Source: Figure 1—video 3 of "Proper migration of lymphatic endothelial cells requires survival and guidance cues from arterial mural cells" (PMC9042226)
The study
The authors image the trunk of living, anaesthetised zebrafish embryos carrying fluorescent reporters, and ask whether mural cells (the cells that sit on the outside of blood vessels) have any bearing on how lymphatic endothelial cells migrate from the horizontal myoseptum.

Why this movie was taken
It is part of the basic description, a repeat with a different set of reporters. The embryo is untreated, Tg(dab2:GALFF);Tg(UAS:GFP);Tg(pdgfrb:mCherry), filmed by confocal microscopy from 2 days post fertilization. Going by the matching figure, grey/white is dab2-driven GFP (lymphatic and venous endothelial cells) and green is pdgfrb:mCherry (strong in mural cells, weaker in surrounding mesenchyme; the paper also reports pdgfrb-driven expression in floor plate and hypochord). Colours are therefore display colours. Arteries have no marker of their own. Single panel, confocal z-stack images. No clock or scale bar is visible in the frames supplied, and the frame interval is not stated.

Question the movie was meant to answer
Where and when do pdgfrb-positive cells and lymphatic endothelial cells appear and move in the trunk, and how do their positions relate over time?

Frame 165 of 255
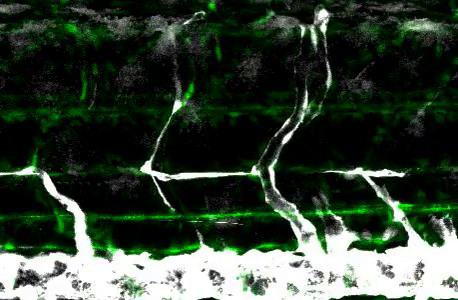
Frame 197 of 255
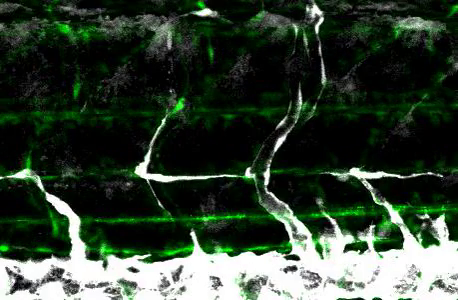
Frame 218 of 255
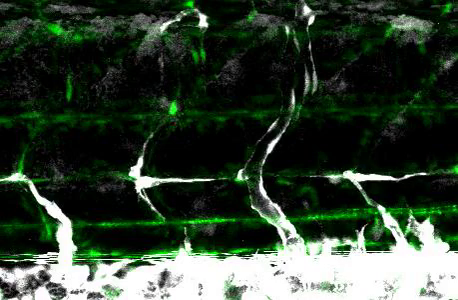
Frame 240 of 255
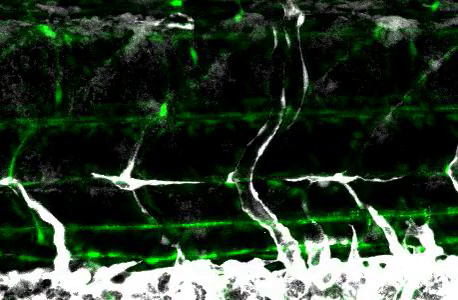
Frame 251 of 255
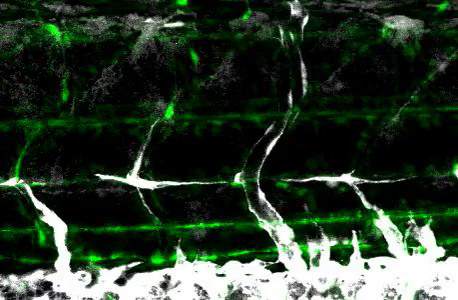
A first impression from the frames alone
The lymphatic strand appears to be divided at the pdgfrb-positive cell. Frames: once the second swelling has climbed, the strand above the pdgfrb-positive cell breaks into faint dots and is lost, while the strand below persists and ends at or next to that cell through 251. The cell compacts, brightens and settles there over the same period. Inference: it may mark or cause the point where climbing cells separate from those rooted at the myoseptum, or hold the lower strand's tip. The upper strand was already dimmer, so depth or thinning could exaggerate the break. My notes treated guidance only, not separation.

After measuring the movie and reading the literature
Climbing lymphatic strand thins and parts near mural cell
In one fish embryo, after lymphatic cells climbed along an artery, the thread joining them to the cells left behind thinned and both ends drew back from a nearby bright mural cell, and the lower end later approached it again; nothing shows that the mural cell cut or held the thread.

Whether a mural cell cuts or holds the strand cannot be tested here: there is one event, with no ablation and no cell-boundary marker.

Two to three days into development, lymphatic cells leave the horizontal myoseptum and climb along arteries. In this embryo one route passes a bright pdgfrb-positive cell, presumably a mural cell. The first reader saw the strand divided at that cell, the lower part ending there to the end.

A separation probably occurs, but not as described. The movie holds about 35 distinct stacks, so the episode is nine or ten time points. At frame 183 a swelling sits above the mural cell. At 191-198 it has moved dorsally and the thread behind it is beaded and within background. A thin thread is visible again at 206; its lower end withdraws dorsally, and from 236 none is detected in three of three stacks.

The lower strand meets the mural cell at 191-198. In six of the nine stacks from 191 its bright tip stands clearly short of it, and at 249 it returns close. The weakened zone still carries three or more times the background maximum, not explained by colour bleed, so a thin link there remains possible. The mural cell brightens against a steady hypochord; it had already slid ventrally by 191, and its area does not clearly shrink.

The simplest account is departure of the cell body with retraction of the processes joining it to the cell behind. The horizontal arm from the same junction shortens over the same period, from about 114 to 62 px, and the ventral arm had earlier vanished and regrown. Against this, the arms are only loosely synchronous, the ventral arm stays extended during the episode, and the horizontal arm parts beside pdgfrb signal.

That the mural cell makes or marks the break rests on proximity in one segment. In Figure 1-video 5 a strand passes a pdgfrb cell at the same level and stays whole. None of five other movies shows a break at a mural cell, but none shows a complete departure past one.

The paper describes guidance and dynamic protrusions, not separation. Figure 1-supplement 1A appears to show this embryo at 63.6 hpf with no clear strand above the mural cell; panel C shows a strand continuous past one at 69 hpf. Disconnection of lymphatic precursors is known at earlier stages. I rate this a minor new example of a familiar process.

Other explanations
1. Mural cell causes the separation or marks its site (about 8%). For: the remnants face each other near it; it becomes brighter at about the same stack (191); the horizontal arm parts near pdgfrb signal too. Against: it reached its place before or as the thread parted; the lower tip leaves it; fig1-video5 shows 1 passage with no break.
2. Mural cell holds the lower tip (about 4%). For: contact at 191-198 and approach at 249. Against: bright tip away in 6 of 9 stacks.
3. No complete break: a link thinned below detection, made to look broken by depth, haze or clipped display (about 18%). For: signal below the MC 3-6 times the null maximum; upper thread in the noise at 191-198 yet visible at 206; static grey haze at the MC; compression. Against: upper thread undetected in 3 of 3 last stacks; its lower end seen to withdraw.
4. Splice, repeated frames or drift alone: excluded; positions are referred to MC and myoseptum and the hypochord is steady.

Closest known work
Nearest: PMC9042226 (source, opened): same movie; guidance by MCs, dynamic protrusions, end state pictured; separation not analysed. PMC6737902 (opened, passages): secondary sprouts connect to an intersegmental vessel and then disconnect to form parachordal cells; regressing vessels pass through a thin membrane connection. Same: lymphatic precursors lose a link. Differs: earlier stage, other vessels, no mural cell. PMC8205915 (opened, passages): repeats detach-then-migrate and the later dorsal or ventral migration; no strand break. PMC6516831, PMC7904002, PMC10900589: search openings only. The 2010 and 2012 artery and chemokine papers cited by the source did not come up and were not read. Left as new: only a frame-by-frame description of one later-stage separation beside a mural cell.

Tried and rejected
A simple upward ridge trace jumped off the strand in several frames and failed at 243; replaced by minimum-cost paths and best vertical paths with side-path nulls. Tip values at 153-161 in a check are thin-point failures and are not used. MC segmentation failed at 243; position taken from neighbours. Colour bleed tested and rejected. The two-arm synchrony idea was weakened by leaving out the first two stacks (r about 0.25). No printed clock, so no speeds. Break height relative to MCs could not be compared across segments: only one dorsal strand climbs in this movie.

